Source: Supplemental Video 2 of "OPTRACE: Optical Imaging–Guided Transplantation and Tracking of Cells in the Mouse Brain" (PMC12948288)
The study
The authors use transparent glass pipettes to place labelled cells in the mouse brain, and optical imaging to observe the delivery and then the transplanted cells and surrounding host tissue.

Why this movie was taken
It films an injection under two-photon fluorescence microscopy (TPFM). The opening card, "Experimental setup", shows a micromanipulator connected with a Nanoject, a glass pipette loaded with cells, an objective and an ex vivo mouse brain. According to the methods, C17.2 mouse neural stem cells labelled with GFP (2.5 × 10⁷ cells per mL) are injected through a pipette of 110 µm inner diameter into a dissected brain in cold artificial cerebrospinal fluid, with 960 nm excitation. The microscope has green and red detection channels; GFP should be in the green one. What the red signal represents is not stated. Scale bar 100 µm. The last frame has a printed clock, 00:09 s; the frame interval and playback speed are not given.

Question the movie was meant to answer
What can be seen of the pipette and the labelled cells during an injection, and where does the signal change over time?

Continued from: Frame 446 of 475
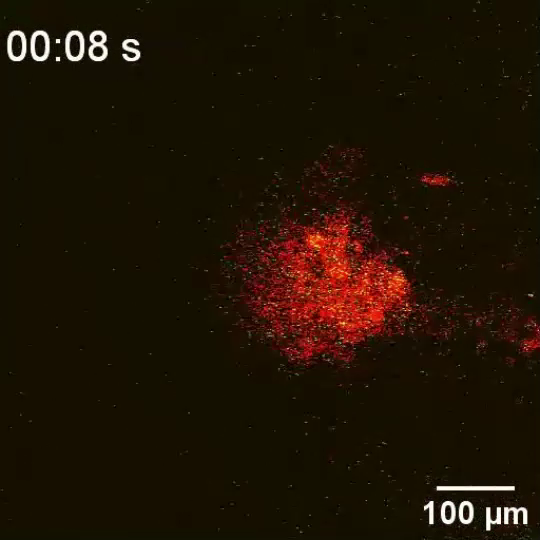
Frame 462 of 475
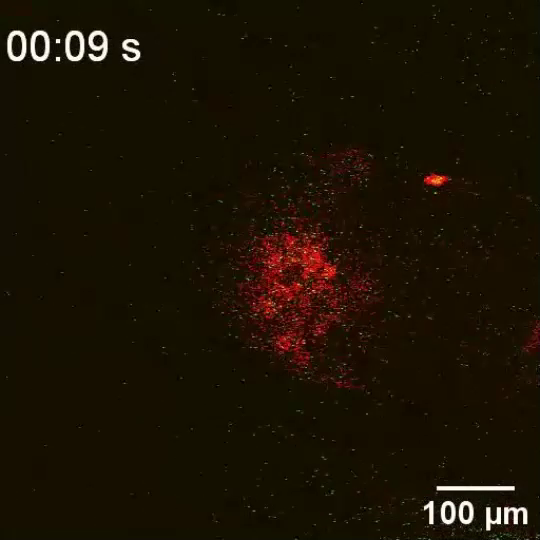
The cells are still being carried toward the presumed opening, but their late, abrupt loss of signal comes mostly from a change in focal depth. At first the rear lobe advances steadily, about 30 µm, while the faint leading edge barely moves. Then, within a few frames, much of the rear and lower mass fades to a haze and the visible rear edge jumps roughly 60 µm farther. The texture still visible near the front keeps moving at its earlier pace, near 70 µm per second, which would carry cells only about 10 µm in that time, so the jump is cells going dark and not faster flow.

The tail and the stationary fragments near the field edge fade at the same moment, though the fragments were not being carried anywhere. The fixed wall patch sharpens and brightens as the cells dim, and a faint lower piece of the outline appears. An axial shift of pipette, brain or objective would explain all of this. The patch's recovery also argues against bleaching, which I had suggested for its dimming.

The clump at the field edge stays there, shrinking. No cells are visible in tissue beyond the tip, so delivery remains probable rather than shown.

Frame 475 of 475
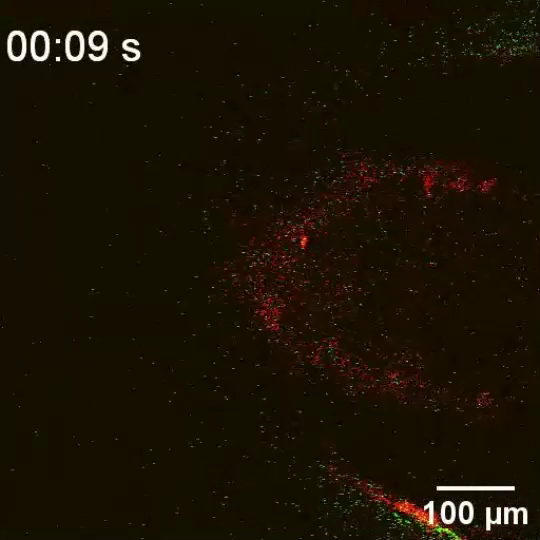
The packed cells vanish from the imaged layer mainly because the depth of view keeps shifting, with outflow continuing alongside. The last aggregates still stream toward the blunt end at about their earlier speed as the mass hollows out from its rear, leaving a rim about 300 µm across. Emptying toward the tip fits cells being expelled, but outflow alone would not reshape the fixed wall patch or brighten structures on both sides of the pipette at the same time. The axial shift therefore looks large.

The rim is largely the same blunt outline that was there before any cells arrived, now more complete. The patch near the opening shows again in nearly its old place, so it probably stayed attached under the passing cells. The rim is therefore more likely glass, or tissue pressed against it, than cells newly stuck there, though a few could cling. A new spot about 10 µm across creeps only about 10 µm along its inner side, so it too is probably attached.

Outside the rim, GFP-channel bands brighten on both flanks, one beside a longer-wavelength streak. That brighter band was faintly present at the start, so tissue autofluorescence or collagen at the brain surface is more likely than leaked cells. Transport inside the pipette is shown; delivery into tissue remains inferred.

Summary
Pressure, presumably from the Nanoject, carries the cell suspension down the pipette as passive flow. Flow is already running at clock 0 s: a small free particle drifts toward the blunt end at about 95 µm per second, while nearby patches stay fixed. Between 1 and 2 s, a dense plug, labelled "Cell aggregates" by the authors, enters. Its leading edge advances about 200 µm from 3 to 6 s. The cells inside move at a nearly constant 50–60 µm per second until about 8 s, rising slightly at the end, far faster than neural precursors crawl. They show no jamming or speeding up.

From about 6 s the visible edge stalls, yet cells just behind it keep moving. They fade over a zone of roughly 90 µm that keeps its place, so they leave the imaged layer there, through the opening or along a lumen tilted below the plane. From about 9 s most of the remaining signal disappears within half a second, too fast for the flow. Stationary fragments fade too, while the fixed wall patch changes shape and structures outside the pipette brighten, so the focal depth has shifted. Release into tissue is therefore inferred.

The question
The movie answers partly. It clearly shows labelled material moving inside a presumed pipette: the outline is partial at first (frame 202), the plug enters and advances (frames 242 to 380), and signal is lost from the rear while the outline reappears (frames 462 to 475). The final rim largely matches the starting outline and its tip patch, so it need not be cells left behind. Individual cells are mostly unresolved, and the longer-wavelength channel dominates. GFP-channel signal follows it weakly, so spillover cannot be excluded. Both signals rise inside the outline until about 6 s, fall to roughly half by 8 s as cells pass out of the layer, then drop with the depth shift. No cells are clearly seen entering tissue. The plug, up to about 230 µm wide, does not match the stated 110 µm bore, so this section may lie above the true opening.

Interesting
1. Cells arrive as a dense, lumpy mass followed by nearly clear lumen, so a steady push could deliver an uneven dose. In MRI-tracked infusions, neural stem cells also left the cannula in bursts at a constant pump rate [PMC5442780]. Clumping is fairly certain; its cause, settling or adhesion, is not. Compare fresh, settled and DNase-treated suspensions, counting cells per pulse.

2. The plug gives little distinct GFP signal. A second label could dominate, or damaged cells could have lost GFP and become autofluorescent. The imbalance is clear, but its cause is uncertain. Image GFP-only, unlabelled and viability-stained cells at the same settings.

3. Two free bodies ahead of the cells move at about 95–100 µm per second, nearly twice as fast as the packed mass. Central streamlines in clear fluid, with the aggregates moving as a plug near the mean speed, would explain this; only two bodies were followed, so confidence is moderate. Inject beads with and without cells to map the flow, and take depth stacks before and after to find the real opening and test whether the bands beside the pipette are tissue or backflow.

